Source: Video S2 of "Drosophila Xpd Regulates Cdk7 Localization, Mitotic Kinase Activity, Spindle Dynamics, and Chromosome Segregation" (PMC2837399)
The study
Xpd is a helicase subunit of the transcription factor TFIIH and also binds the Cdk-activating kinase (Cdk7/CycH/Mat1). The authors make embryos whose mothers supply no detectable Xpd ("xpd eE" embryos) and examine the rapid early nuclear divisions, which do not need embryonic transcription.

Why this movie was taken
It is a live confocal recording of one whole xpd eE embryo during the late syncytial nuclear division cycles, when many nuclei divide in a shared cytoplasm; Video S1 is the control. Green is G147, a gene-trap line in which GFP is fused to a microtubule-associated protein and marks the mitotic spindles. DNA is not labelled. Single panel; the embryo lies diagonally. The still figures taken from these movies have anterior to the left, but the movie itself has no orientation label. Images were taken every 30 s; the printed clock runs from 0 to 5010 s (shown first in Ks, later in s). No scale bar.

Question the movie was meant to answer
In an embryo without maternal Xpd, when and where do nuclei across the embryo go through each division, and what do their spindles look like?

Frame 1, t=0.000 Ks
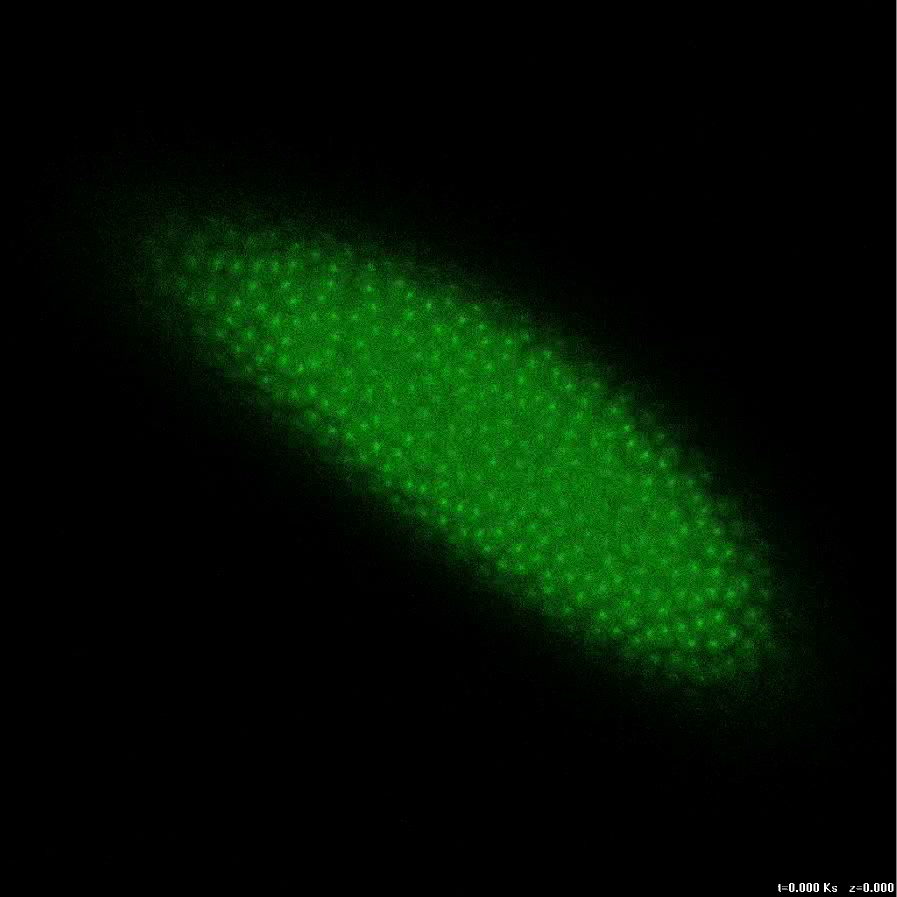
This embryo is a syncytium: hundreds of nuclei lie in a layer beneath the plasma membrane, sharing one cytoplasm with no cell membranes between them. Maternally loaded proteins and RNAs drive their cycles, which alternate rapidly between S phase and mitosis. Each nucleus carries centrosomes that organise microtubules, and Cdk1–cyclin activity turns these arrays into spindles. Because active Cdk1 promotes its own activation and neighbours share cytoplasm, normal embryos divide nearly synchronously, in fast waves that start near both poles and meet in the middle [PMC3616919]. Cdk1 also needs an activating phosphorylation from the Cdk7 complex, which Xpd binds. Removing maternal Xpd therefore tests whether it helps coordinate these divisions, largely apart from its role in transcription.

The nuclei now appear to be between divisions, in interphase or perhaps very early prophase. G147 marks compact, regularly spaced foci rather than elongated bipolar spindles; these are probably centrosomal microtubule asters. Most are probably single centrosomes, the two of each nucleus already lying well apart, so foci should outnumber nuclei about two to one. The diffuse signal around them fits G147 protein in the cytoplasm and fine microtubules. The foci look alike from end to end, so no mitotic front is evident, and their even spacing indicates an orderly cortical layer. Their weaker contrast in the middle probably reflects focal depth on a curved surface. The nuclear cycle number cannot be fixed from this frame alone.

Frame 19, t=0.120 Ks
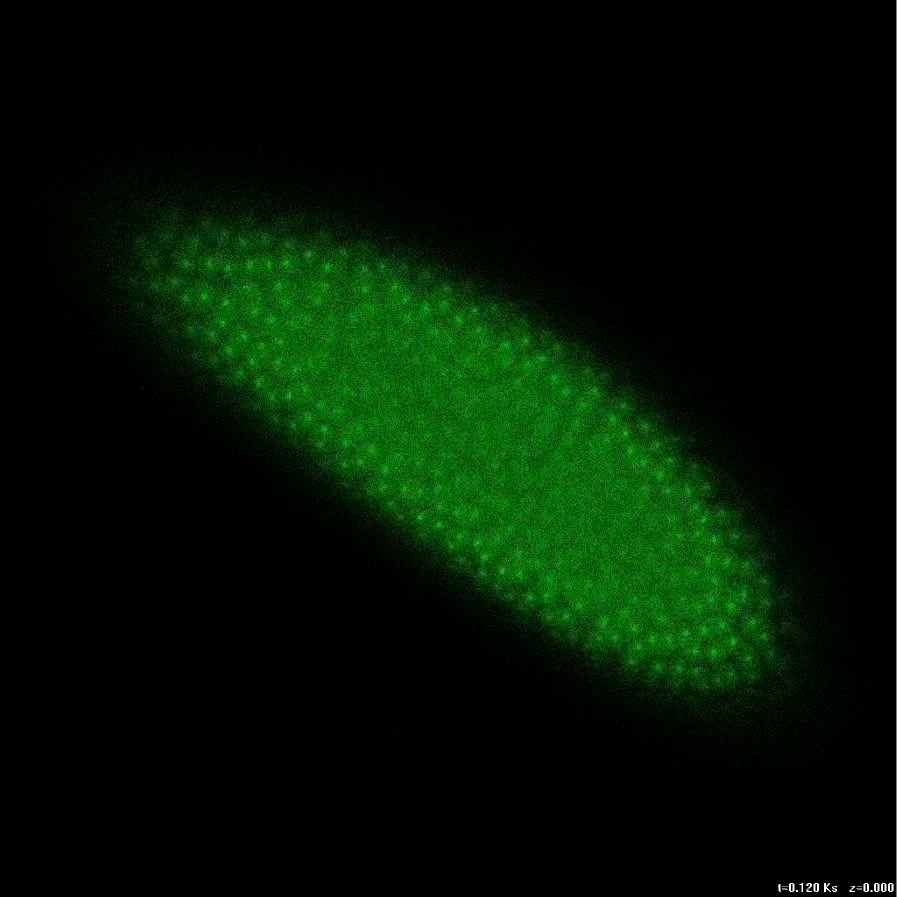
The nuclei remain in interphase across the part of the embryo that can be read. After two minutes G147 still marks compact foci at both ends and along both flanks, and none has stretched into a bipolar spindle, so no region has visibly entered mitosis ahead of another. This fits S phase, when the nuclei are probably copying their DNA while Cdk1 activity stays below the level needed to build spindles. In normal embryos, interphases in the late syncytial cycles last several minutes, so two quiet minutes do not yet indicate a delay caused by losing Xpd.

The foci fade gradually from the middle while the surrounding band of foci shifts outward. That pattern is best explained by the focal plane now cutting slightly below the cortical layer, rather than by central asters disassembling, and it supports the earlier focal-depth reading. It also means the timing of the central nuclei cannot be judged here.

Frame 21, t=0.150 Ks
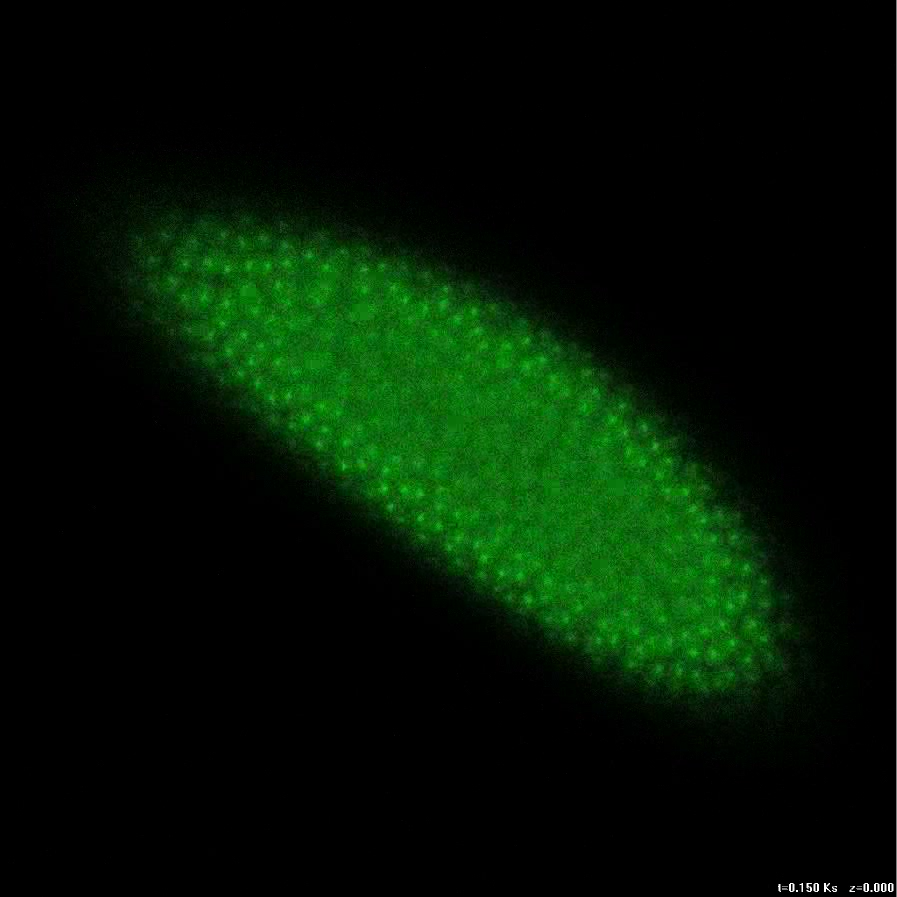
The nuclei show no visible step into spindle assembly in these 30 seconds. G147 still marks compact foci at both ends and along both flanks, in much the same spacing, and none is joined to a neighbour by spindle microtubules. In normal embryos the two centrosomes of a nucleus move to opposite sides before the spindle forms. Here the even spacing of single foci suggests that this separation has already happened, so the centrosomes are in place and the nuclei may be in late interphase or prophase, waiting for enough Cdk1 activity to open the nuclear envelope.

The smooth patches among the foci towards one end are video compression, so they should not be read as a local group of nuclei entering mitosis early. The legible nuclei therefore still look alike, but this says little about synchrony, because differences in Cdk1 activity between regions would show with this marker only once the microtubules reorganise.

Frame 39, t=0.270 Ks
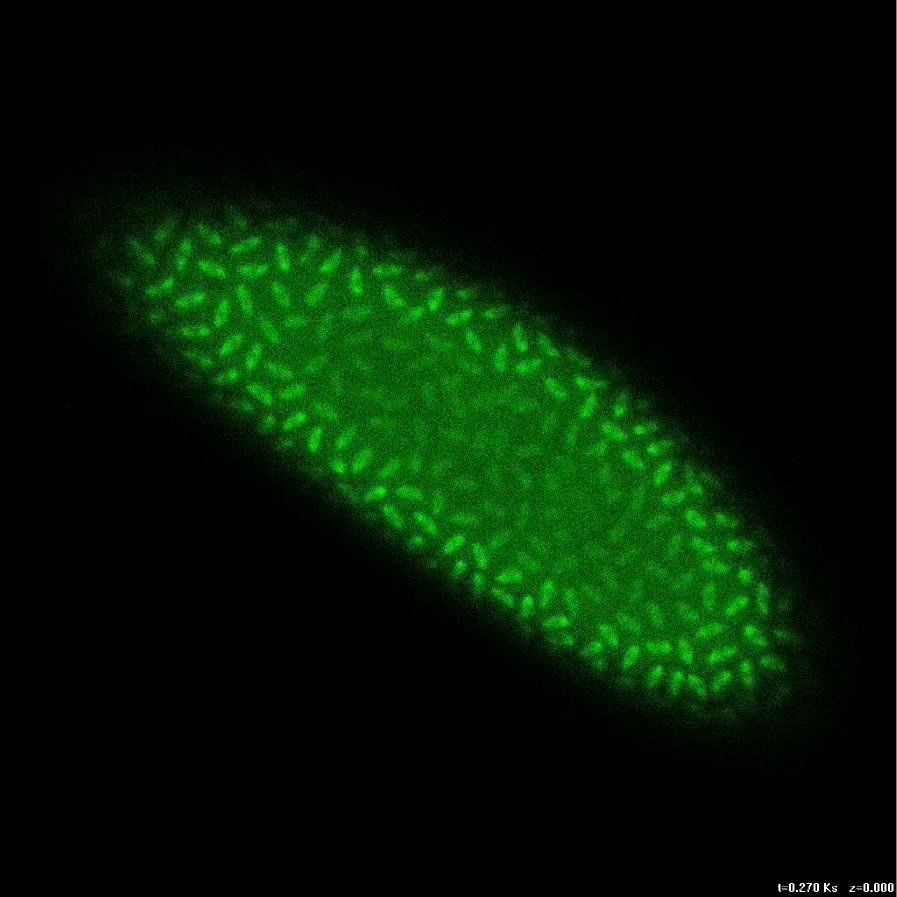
The nuclei have entered mitosis and built bipolar spindles across the whole embryo within about two minutes. First the G147 foci brighten as neighbouring pairs, then signal fills the gap between partners, and by 0.270 Ks each pair has become a short, tapered spindle. This probably reflects rising Cdk1 activity, which lets the nuclear envelope open at the poles so that centrosomal microtubules can reach the chromosomes. The spindles are probably in prometaphase or metaphase; without a DNA label, chromosome alignment cannot be judged. Faint spindles in the middle show that the central nuclei entered too.

Entry is nearly synchronous but not perfectly so. Along both flanks and at the lower-right end, most pairs are already bridged at 0.210 Ks, whereas those at the narrower upper-left end stay separate until about 0.240 Ks, a delay of roughly 30 s. The size of this offset is ordinary, although normal waves begin near both poles [PMC3616919], and here one end trails. Without detectable maternal Xpd, this embryo can still enter mitosis and assemble orderly spindles, at least in this cycle.

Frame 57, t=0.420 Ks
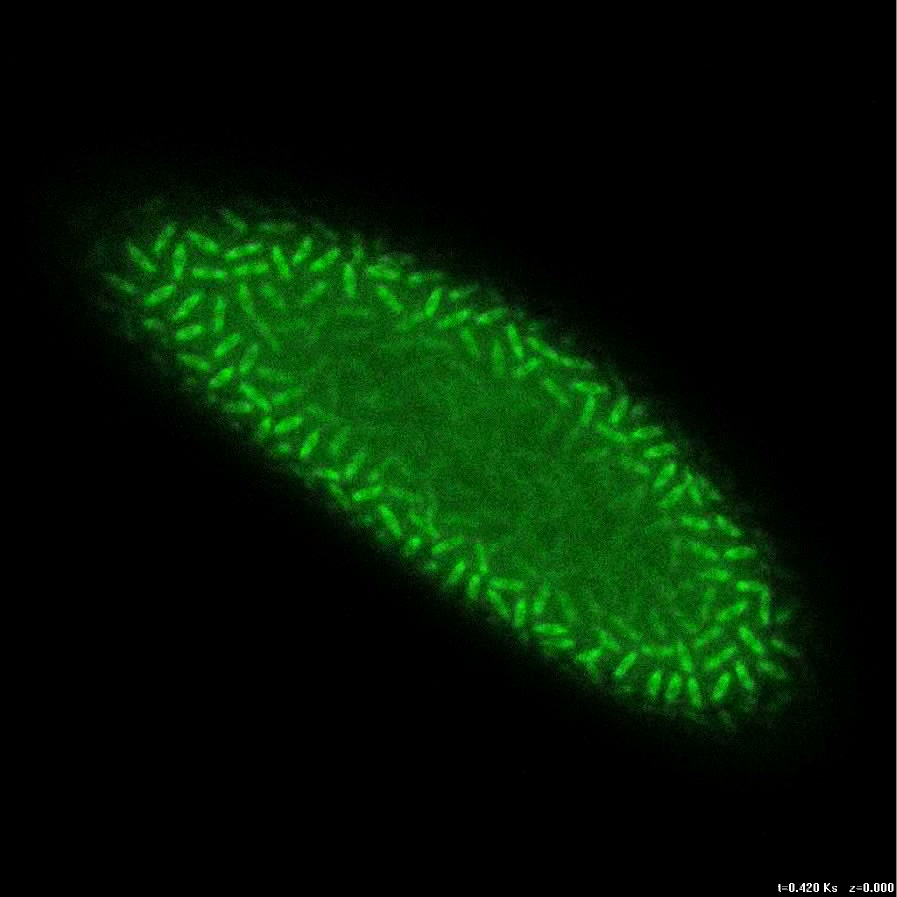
The spindles lengthen and remain bipolar across the readable cortex, probably passing from metaphase into early anaphase by the end of this interval. G147 marks short, plump spindles at first. They stretch gradually into longer, narrower ones, at both ends and along both flanks, with no region clearly far ahead. In normal embryos, kinesin-5 and other motors slide overlapping microtubules apart in anaphase B, once the anaphase-promoting complex has triggered cyclin and securin destruction. Such sliding probably contributes here, but continued prometaphase growth could explain the earlier lengthening, and chromatid separation cannot be seen without a DNA label.

About three minutes from spindle assembly to this stage is within the range for late syncytial mitoses, so there is no sign yet of a metaphase arrest. Neighbouring spindles remain mostly separate, although some nearly meet end to end where they crowd along the curved flanks. The central spindles show only as faint streaks because they lie out of focus, so their stage remains uncertain.

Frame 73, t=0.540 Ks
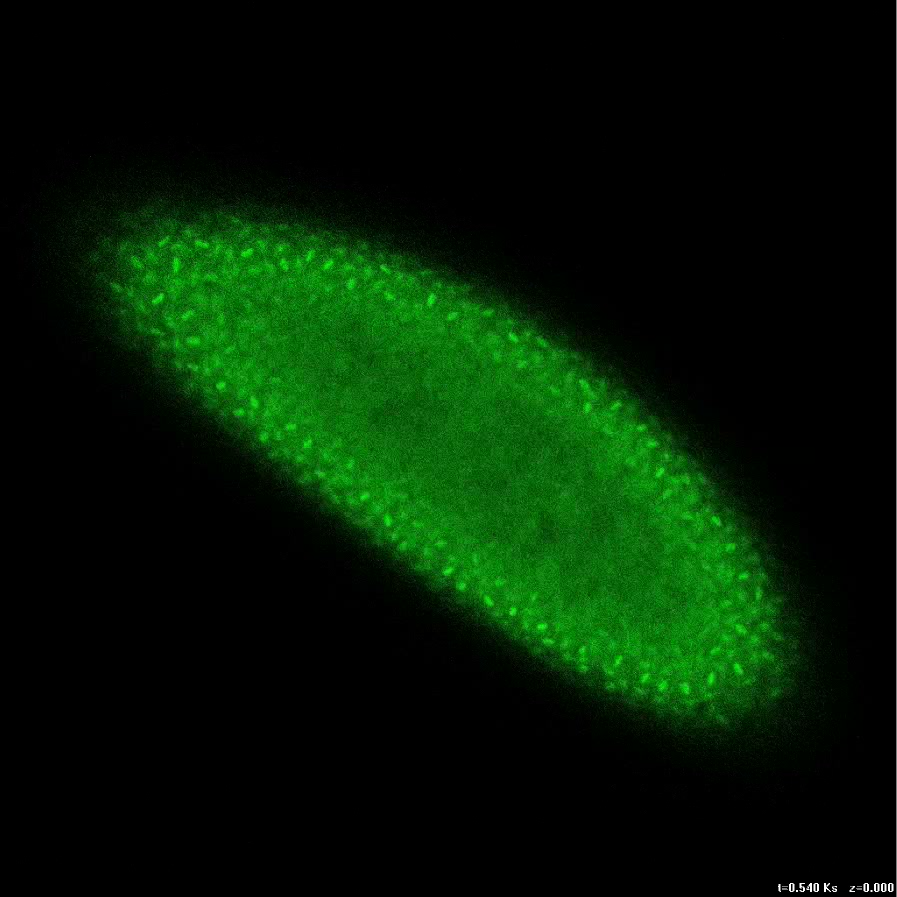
The nuclei are leaving mitosis: their spindles finish elongating, then come apart, leaving a compact remnant between each pair of presumed daughters. G147 first marks longer, thinner spindles, then fades along their arms until one short bar remains. Several bars keep the position and orientation of the earlier spindle's middle, so they are probably midzone bundles in telophase, where antiparallel microtubules overlap, rather than centrosomal asters. The final lengthening strengthens the anaphase B reading. The diffuse signal rises as the arms vanish, consistent with G147 protein returning to the cytoplasm as microtubules depolymerise. Falling Cdk1 activity after cyclin destruction probably drives this.

Breakdown begins along the middle flanks at about 0.480 Ks, while both ends still hold long spindles. The lower-right end follows within about 30 s, and the upper-left end, which entered last, also leaves last, still holding long spindles at 0.510 Ks. The order of exit therefore broadly repeats that of entry, as a local timer would predict. The offsets are small and could still be normal. Without detectable maternal Xpd, the readable nuclei complete this exit with no sign of arrest.

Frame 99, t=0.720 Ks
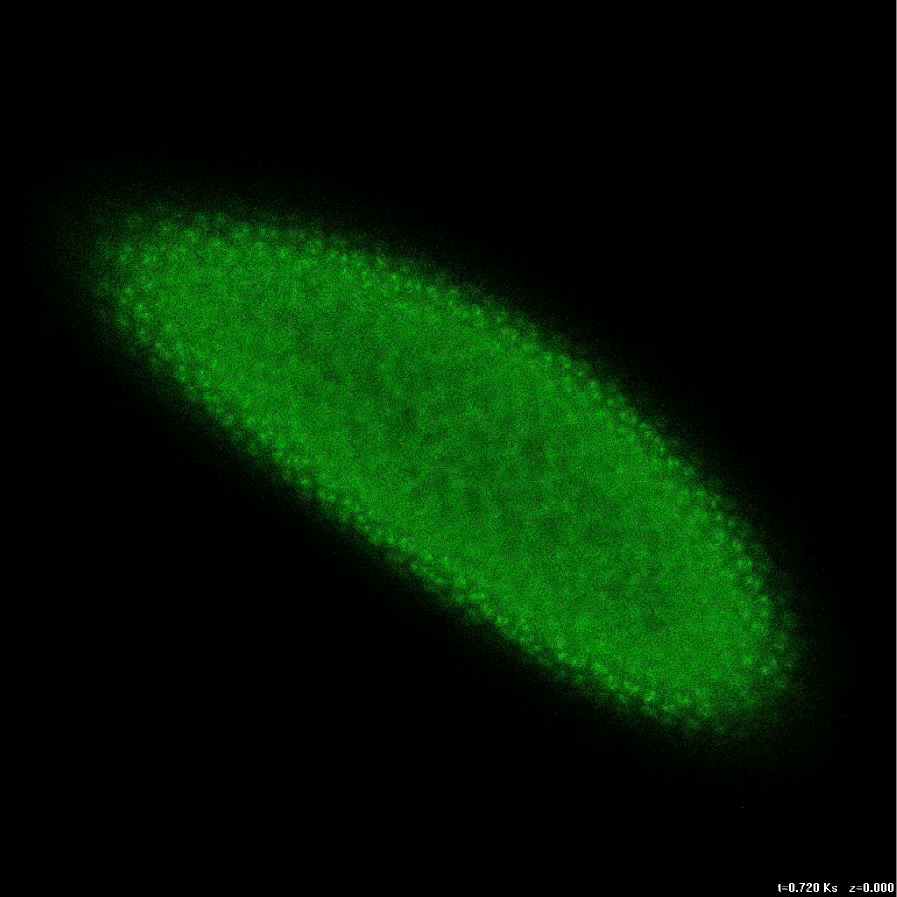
The nuclei complete telophase and return to interphase across the readable cortex. The bars marked by G147 shrink and dim in place over about two minutes without splitting or moving apart. That supports their being midzone remnants and not paired asters. Midzone bundles normally outlast the rest of the spindle because crosslinkers stabilise their overlapping microtubules. No furrow is expected to cut through them here, as these nuclei divide without full cytokinesis. Bars near the ends remain distinct slightly longer than those along the middle flanks, in keeping with the earlier exit sweep.

By 0.720 Ks, smaller, rounder foci line the cortex in a closely spaced row. They are probably centrosomal asters of the daughter nuclei, whose Cdk1 activity should now be low enough for S phase. The faint dark patches appearing in the middle could be re-formed nuclei excluding G147, or yolk. The closer spacing suggests nuclear number has risen, but without a DNA label, equal chromosome segregation remains unproven.

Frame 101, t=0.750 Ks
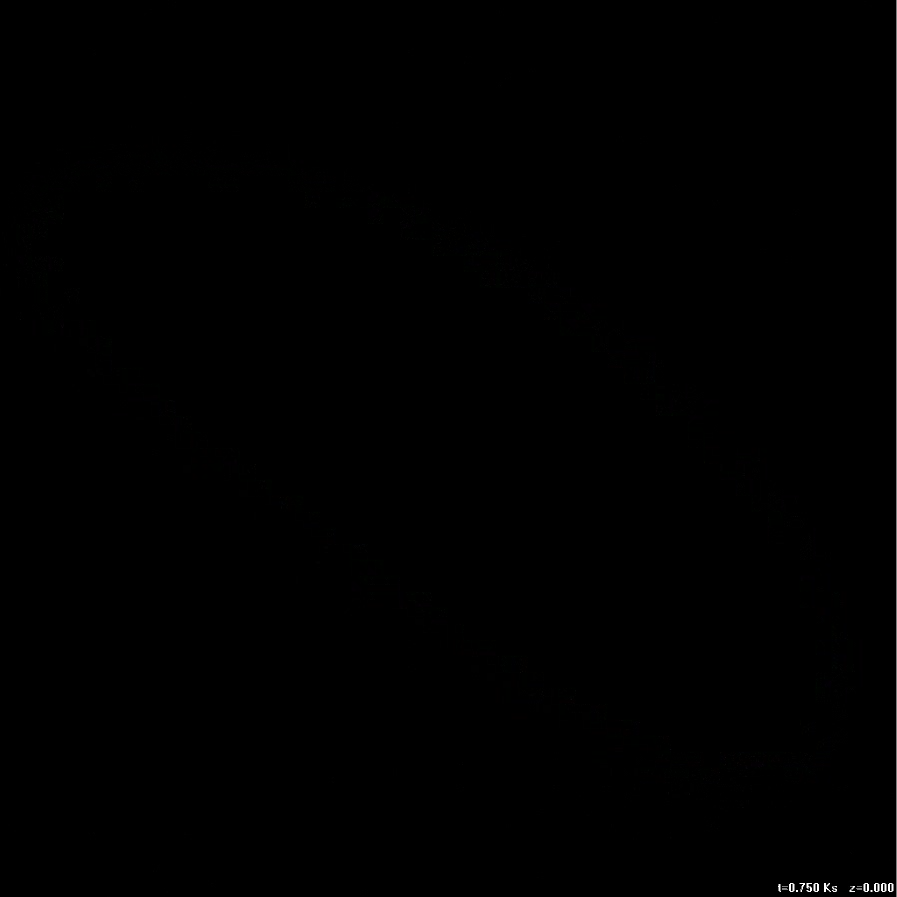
The nuclei cannot be followed at this time point, because almost no G147 signal was recorded from any part of the embryo. This is best read as a gap in imaging: the asters, the diffuse cytoplasmic pool and both ends of the embryo vanish together within 30 s. Microtubule disassembly would release G147 into the cytoplasm and leave the embryo glowing, as it did during the last mitotic exit, and destruction of the whole GFP pool that fast is implausible. The faint outline that remains is compression residue and shows neither nuclei nor the embryo's true edge.

The daughter nuclei are probably still in early interphase, as they were at 0.720 Ks, but that is inferred rather than seen. The blank gives no evidence that losing maternal Xpd has harmed the embryo, and it leaves the earlier reading of a completed division unchanged.

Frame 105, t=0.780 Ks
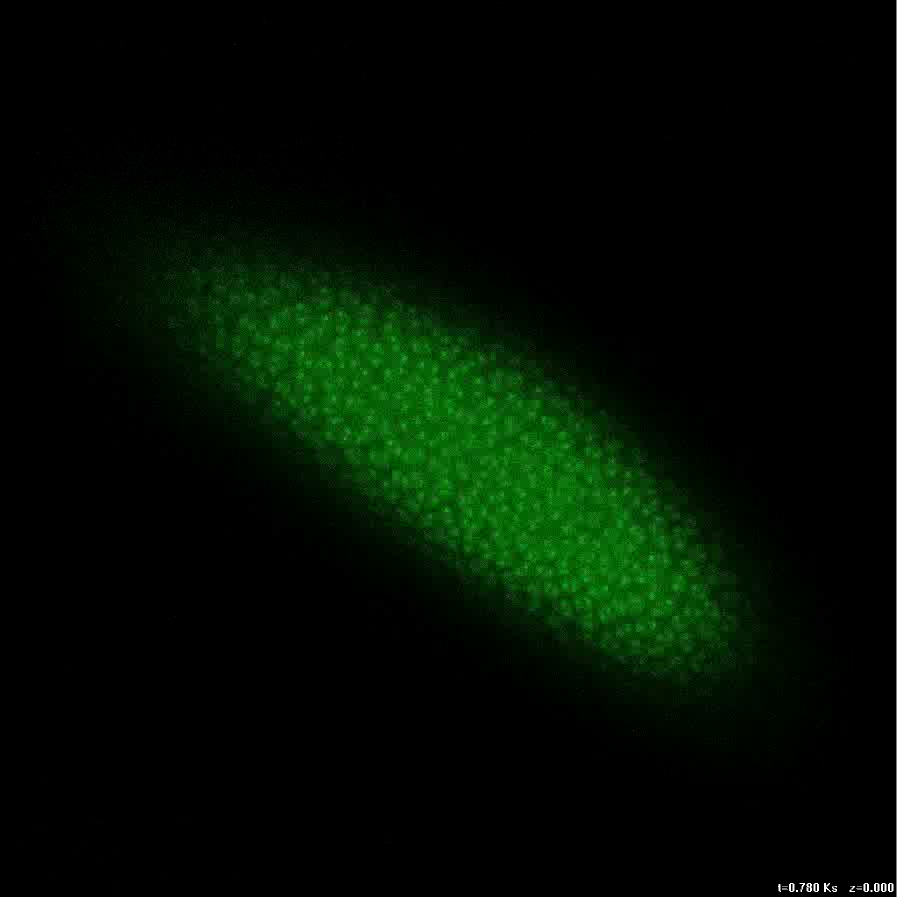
The nuclei are in interphase across the middle of the embryo, which can now be read: G147 marks closely spaced, compact foci there, with no elongated spindles or midzone bars. The central nuclei, too faint to stage through the last mitosis, have therefore left it too, and no patch of them looks stuck in division. The foci are probably centrosomal asters of daughter nuclei in early S phase, with Cdk1 activity low again after cyclin destruction. Their spacing suggests that most are single centrosomes, the two of each daughter having already moved apart, so the number of nuclei is probably about half the number of foci.

The return of both the asters and the cytoplasmic pool within 30 s confirms that the blank was a gap in imaging. The focal plane now grazes the surface nearest the lens, so the dim ends and narrower outline reflect depth, not lost nuclei or a shrunken embryo. Smooth patches among the foci are compression, so local gaps in the layer cannot be judged.

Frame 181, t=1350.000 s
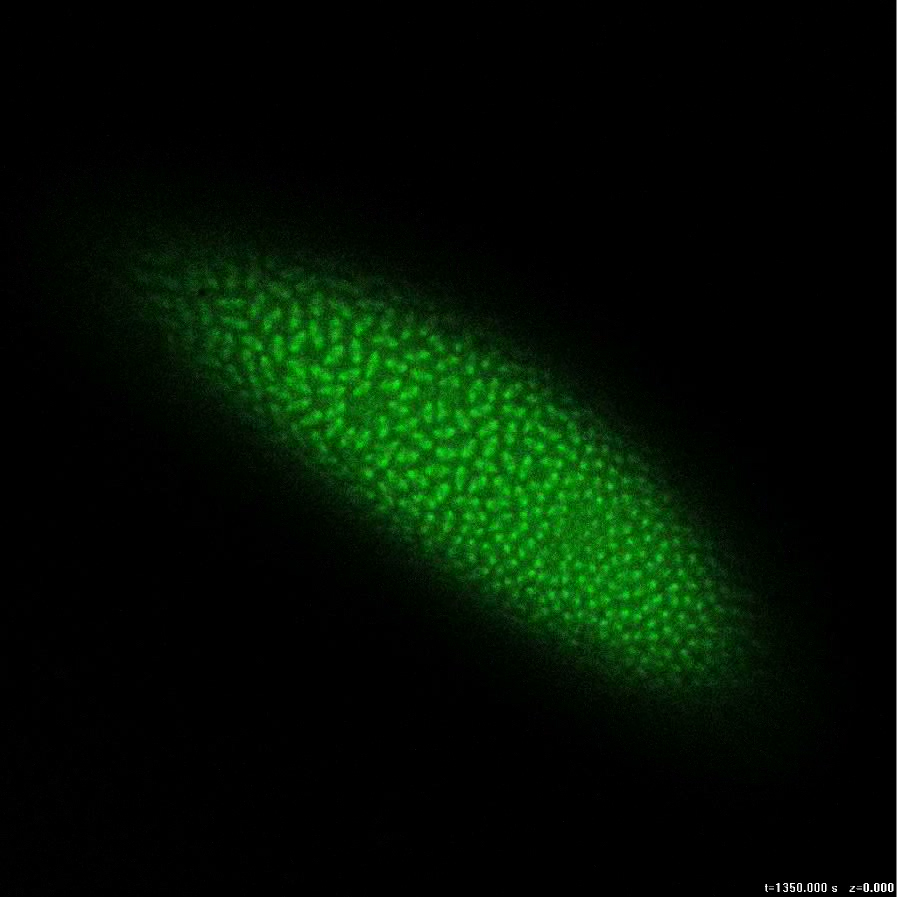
The nuclei enter a second mitosis after a long interphase, and this time the entry is clearly graded along the embryo. For about eight minutes G147 foci stay compact, becoming sharper and more regularly spaced, probably as the separated centrosomes mature while DNA replicates. The change then comes within the last 90 s: foci toward the upper-left end pair up at about 1290 s and bridge into short spindles by 1320 s. By 1350 s that half carries bipolar spindles, the middle holds shorter ones, and many nuclei toward the opposite end still show separate asters.

This looks like a wave of Cdk1 activation. It starts at the end that was last to enter and leave the previous mitosis, so the order has reversed. Normal waves start near both poles and meet in the middle, as in the control movie, where they cross within about a minute. Embryos lacking Xpd instead tend to start at one pole and nearly reach the other before divisions begin there [PMC4283652], and this one-ended front fits that. Roughly 18 minutes separate the spindle assemblies, only slightly more than the control's 16 minutes at similar nuclear density.

